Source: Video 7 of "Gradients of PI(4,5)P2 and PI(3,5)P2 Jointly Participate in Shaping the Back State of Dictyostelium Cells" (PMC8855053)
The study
The authors ask how proteins come to be distributed unevenly along the plasma membrane of Dictyostelium cells, and which membrane lipids and lipid enzymes are involved. They tagged candidate enzymes for the turnover of the lipid PI(3,5)P2 with GFP, one Fig4 protein and nine putative myotubularin phosphatases (Mtm1-9), and looked at where each one sits in the cell.

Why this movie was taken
It is part of that localization survey and shows one of the myotubularins, Mtm6. Wild-type (WT, Ax2 strain) cells expressing Mtm6-GFP were filmed during macropinocytosis, the bulk uptake of fluid. Green is Mtm6-GFP, so brightness reports where the tagged protein is; there is no separate marker for membrane or actin. Single panel, fluorescence only. No drug or added stimulus is mentioned for this movie. Frames are 6 s apart, and the printed clock (min:s) runs from 00:00 to 01:54. Scale bar 5 µm.

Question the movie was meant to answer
Where in the cell is Mtm6-GFP found, and does its distribution change over time as the cell changes shape and takes up fluid?

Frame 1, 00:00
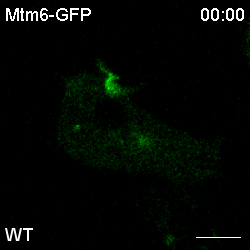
An axenic Dictyostelium cell such as Ax2 feeds by macropinocytosis. In other work, a plasma membrane patch rich in active Ras and PIP3 organizes a ring of actin-driven protrusion around itself; the resulting cup closes over fluid, and the internalized vesicle exchanges PIP3 for PI(3,4)P2 and then PI3P (PMC8980073), while PI(3,5)P2 builds up only about 2-3 min after uptake (PMC10309190). Myotubularins typically remove the 3-phosphate from PI3P and PI(3,5)P2, so one might expect Mtm6 on internal vesicles. The movie tests where it actually goes, although GFP position reports recruitment, not enzyme activity.

At this moment most of the cell body holds a weak, diffuse pool of Mtm6-GFP, presumably cytosolic, while one stretch of the cell edge concentrates it strongly. That patch curves inward and tapers into thin projections on both sides, as expected for an open macropinocytic cup with its lips, so Mtm6 is probably recruited to the cup before any vesicle forms. Without a membrane or actin marker, a thick fold or ruffle could contribute to the brightness, but the rest of the edge shows no comparable enrichment. The rounded, signal-poor area beneath the cup, a little over 3 µm across, may be the nucleus, if the fusion protein is kept out of it, or a vacuole or earlier macropinosome. A small spot and a hazier cluster deeper inside suggest a minor pool on internal compartments, identity unknown.

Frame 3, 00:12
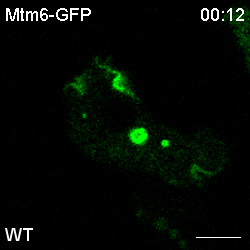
Mtm6-GFP now marks an internal compartment intensely. The hazy cluster deep in the cell became a compact, filled spot about 1.5 µm across by 6 s and, by 12 s, a body about 2 µm across with a slightly dimmer centre, brighter than the cup, with a smaller one beside it. The dim centre suggests protein on the membrane of a fluid-filled vesicle, probably a macropinosome. The cup seen earlier is still open, so this vesicle did not come from it; it may have closed out of plane, or could be a cup on the upper or lower surface cut across. Rapid recruitment, perhaps to PI3P, would fit, but a spot that widens and then hollows is also what a vesicle rising into the focal plane would give. The diffuse pool does not weaken measurably, so this body need not have drained the cytosol. The internal pool I called minor is therefore now the strongest.

The cell also builds two further Mtm6-rich, inward-curving edge patches, one near the first cup and one at the opposite end, probably new cups, so enrichment is no longer confined to one site.

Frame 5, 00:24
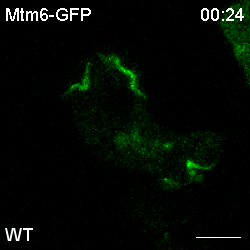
The cell keeps Mtm6-GFP on its edge patches while the bright internal body disappears. That body is still intense at 18 s, slightly smaller (about 1.8 µm) and with its dim centre nearly filled, then gone by 24 s, leaving two faint hazy patches, one where it sat and one about 2 µm away. Its smaller neighbour had already faded by 18 s. The vesicle could have shed Mtm6 as its lipids changed. But a body that goes from small and filled, to larger and hollow, to smaller and filled again is what a focal plane would cut from the cap, middle and far cap of a passing vesicle. Motion through focus is therefore at least as likely as recruitment followed by loss.

The first cup flattens into a thin, kinked line lying farther outward, and no vesicle appears beneath it. It has probably opened out or retracted rather than sealed, although closure out of plane remains possible. The neighbouring patch sharpens into a V with two extended arms, as expected of a deepening cup with lips. At the opposite end, the patch brightens at its inner corner and another short enriched stretch appears nearby, so Mtm6 recruitment tracks several separate edge domains.

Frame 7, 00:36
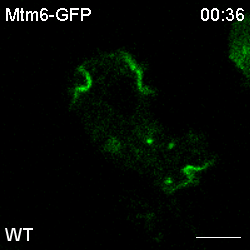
The cell is shaping one cup while keeping Mtm6 on membrane that is barely indented. The V-shaped patch rounds into a C by 36 s, its upper lip bending over the opening, as expected when actin-driven lips rise around a held membrane domain. The mouth is still open, so Mtm6 is present before closure.

The first patch persists on the edge, losing signal near the cell apex while its other end kinks outward like a lip. This supports the view that it never sealed. Mtm6 stays on it as a thin line whether curved or nearly straight, so recruitment probably follows membrane composition more than curvature or thick folds.

At the opposite end, the bright inner corner and the lower stretch now join into one continuous, folded enriched edge, so these may be parts of a single cup.

Inside, small Mtm6 puncta appear and one brightens from 30 to 36 s, possibly endosomal vesicles; another dims and returns, suggesting movement through focus. The large body does not return at its former brightness, but a faint, evenly hazy body about 1.6 µm across persists in the same part of the cell. It could be the same vesicle out of focus or stripped of most Mtm6, or a different compartment.

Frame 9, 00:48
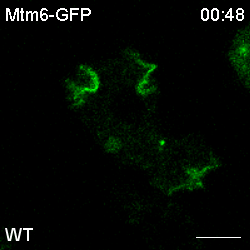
The cell reshapes its Mtm6-rich edge domains without sealing any of them visibly. In the C-shaped cup, the base moves about 1 µm inward while the lower lip forks and becomes a thicker, ruffled fold by 48 s. The mouth remains open, so the cup is enlarging, probably as actin-driven lips extend. Mtm6 stays along its inner wall.

The first patch, nearly straight at 36 s, throws out a new peak from its middle by 42 s. By 48 s it is a zigzag, with a small pocket curling between the peak and the lower lip. I read this patch earlier as a cup opening out; it now looks like a persistent Mtm6 domain that can fold again, which supports recruitment by membrane composition.

At the opposite end, the bright inner corner dims and the folds converge into a branched shape, perhaps a collapsing cup; no vesicle separates.

Two puncta move, then only one remains; whether the other merged or left focus is unclear.

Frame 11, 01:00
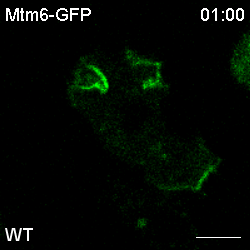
The cell narrows its most advanced cup while abandoning the one at the opposite end. The C-shaped cup, little changed at 54 s, becomes a wedge by 60 s: its base moves about 1 µm deeper, its two walls converge and the ruffled lower lip thins. A faint signal now spans the mouth, so closure may be starting, but no sealed vesicle is visible. Mtm6 concentrates at the inner tip, around a small dim pocket where the walls meet, perhaps partly because two membranes lie close together there.

The first patch squeezes its pocket into a tight fold by 54 s, then pushes the stretch above it outward; no vesicle leaves.

At the opposite end, the branched folds smooth into an angular, outward edge within 6 s, supporting collapse. Mtm6 remains there, so it needs neither inward curvature nor folding. A hazy internal body and the bright punctum fade by 54 s, perhaps leaving focus.

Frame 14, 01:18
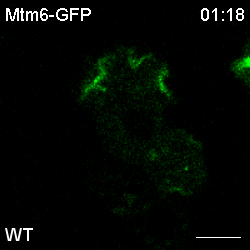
The cell squeezes two cups toward closure, but neither can be seen to release a free vesicle. By 1:06 the narrowed cup has given way to a ring about 1.5 µm across and, about 2 µm deeper, a small spot whose faint tail points back toward the ring; only haze lies where the cup's walls stood. The tight fold of the first patch likewise becomes a compact body just inside the edge. In other work, Dictyostelium cups close at lip or base, new vesicles can stay tethered to the surface for 10 s or more, and some closures abort (PMC7614961), so the ring may be a sealing vesicle or a cup still open out of plane.

By 1:12 a folded enriched edge replaces the ring, with the small spot still in place at its tip, and by 1:18 a short spur remains there. This part of the cup therefore probably never detached. The other body dims to a speck, with a haze a little deeper, and is lost by 1:18. It may be a macropinosome moving inward and shedding Mtm6, as released macropinosomes lose PIP3 (PMC7614961). Near-simultaneous loss at both sites does not decide this, since one small focal shift would affect both.

The first patch, which I thought would not seal, may have shed part of itself; the rest splits into two inward-bending domains. At the opposite end, Mtm6 mostly leaves the edge as it rounds up, so edge domains also dissolve; two bright puncta in that half at 1:12 are down to one weak one at 1:18.

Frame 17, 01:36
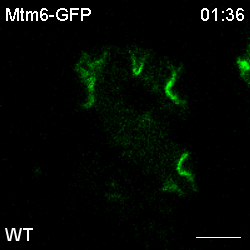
The cell builds a new cup at the opposite end, where Mtm6 had mostly left the edge. Only haze lies there at 1:24, but by 1:30 Mtm6-GFP outlines a ring about 1.5-2 µm across. By 1:36 it lines a sharp C that opens outward, with its lower lip extended. Fast recruitment from the cytosol to a newly activated membrane domain would fit, although a cup swinging into the focal plane could add to it. Because this ring proved to be an open cup, the ring at 1:06 may well have been one too, which leaves still less support for rapid Mtm6 loss from sealed vesicles.

The two domains left from the first patch also advance: the V deepens by nearly 1 µm into a narrow U, and its neighbour folds, then widens into a brighter arc. The former C-shaped cup straightens, then ruffles at one end. No bright internal body forms, so Mtm6 stays mainly on open edge domains.

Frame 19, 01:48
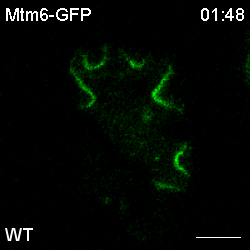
The cell is now running several cups at once, and Mtm6-GFP lines each one while it is still open. The arc beside the narrow U drives its base about 1.5 µm inward and becomes a deep, sharp V with long arms, labelled along nearly its whole length. The ruffled end of the former C-shaped cup resolves into a rounded, outward-opening cup, distinct from the thin, hooked line beside it, so a broad Mtm6 domain has probably divided or been reshaped into two.

The narrow U pinches into a compact, bright body by 1:42, but a shallower open cup lies there by 1:48. It may have squeezed shut and reopened, or sealed off a vesicle that then lost Mtm6 or left focus while the rest of the domain stayed on the surface, as happens when Dictyostelium cups close at their base (PMC7614961). The compact body at 1:06 can be read in the same two ways.

At the opposite end, the C stays open and its long lower lip shortens, while nearby haze sharpens into a thin enriched line. Inside are only haze and a small punctum, so any loading of vesicles is brief or rare.

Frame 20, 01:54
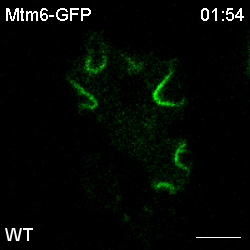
The cell carries its cups to different fates in the same 6 s. The deep V rounds at its base while its lower arm swings toward the upper one and curls at the tip, narrowing the mouth from about 5 to under 4 µm. Its lips are probably converging, but it is still open. The rounded cup nearby also narrows into a U, with faint signal reaching outward along its lips. At the opposite end the thin enriched line bends into an arch, probably a new shallow cup beside the still-open C.

The shallow cup left from the narrow U instead blurs into haze, so it collapsed, lost Mtm6 or left focus. No labelled vesicle appears beneath it, and the small internal punctum is gone.

Across the movie, Mtm6-GFP is mainly a dynamic marker of open macropinocytic cups over a weak cytosolic pool. Cup lipids may recruit it, but that is not tested here, and its behaviour after sealing remains unresolved.

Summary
The Ax2 cell keeps a weak, diffuse, probably cytosolic pool of Mtm6-GFP, which stays about level throughout, and repeatedly concentrates the protein on limited stretches of its edge. In other work, macropinocytic cups form around plasma membrane patches rich in active Ras and PIP3, and actin-driven lips close them. Here Mtm6 lines one open cup at 0:00 and three edge sites by 0:12, while an internal body up to about 2 µm across is bright at 0:06-0:18 and gone by 0:24, leaving only hazy patches. One cup deepens and narrows from 0:24 to 1:00. A ring with a deeper spot, and a compact body beside a neighbouring fold, replace these at 1:06. By 1:12 the ring has given way to a folded edge with the spot still at its tip, so that cup probably had not fully detached; the other body fades by 1:18 and may be a sealed vesicle. The opposite end flattens by 1:00, loses most label by 1:18, and forms a new cup at 1:30-1:36. By 1:54 the cell runs several labelled cups at once, one with a narrowing mouth. No cup can be followed with certainty through closure.

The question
The movie answers this partly. It shows clearly that Mtm6-GFP is enriched on discrete plasma membrane domains, mostly open, cup-shaped ones, above a diffuse pool (0:00, 0:24, 1:36, 1:54). It also shows that the distribution changes within 6-12 s: domains appear, fold, split and fade as the edge reshapes, and label persists on nearly straight edge (1:00). Internal bodies and puncta carry Mtm6 brightly only for short times. The movie does not settle whether Mtm6 stays on macropinosomes after sealing, because there is no fluid marker and only one focal plane. Nor does it show which lipid recruits Mtm6, or its enzyme activity. Essentially one cell is followed. A rounded area 3-4 µm across that excludes Mtm6 lasts from start to end without emptying, so it is more likely the nucleus than a contractile vacuole.

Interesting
Mtm6 sits on cups before they close, although PI3P and PI(3,5)P2, the usual myotubularin substrates, are expected mainly on internal vesicles, PI(3,5)P2 only about 2-3 min after uptake (PMC10309190). It may bind PIP3 or a cup protein. The location is fairly certain, the cause a guess. Co-image PIP3, PI3P and active Ras reporters, inhibit PI3-kinase, and mutate the putative lipid-binding domain.

Mtm6 domains outlast changes in shape: the edge stays labelled when nearly straight (0:24, 1:00), and broad domains appear to divide (1:18, 1:48). Membrane composition may therefore set recruitment more than curvature, and splitting may multiply cups. PIP3 domains in Ax2 also split, and part of a domain can stay on the surface after a cup closes at its base (PMC7614961). I am moderately sure; extra membrane in folds could add brightness. Test with a uniform membrane marker, actin inhibition and fast volumetric imaging.

Bright internal bodies vanish within 6-12 s (0:18-0:24, 1:06-1:18). Mtm6 may leave as vesicle lipids change, but the first body widens and hollows, then shrinks and fills (0:06-0:18), as a vesicle crossing the focal plane would, and the ring at 1:06 may be a cup that reopened. I am unsure. Follow dextran-filled macropinosomes in 3D with PIP3, PI3P and PI(3,5)P2 reporters, and compare mtm6-null cells.

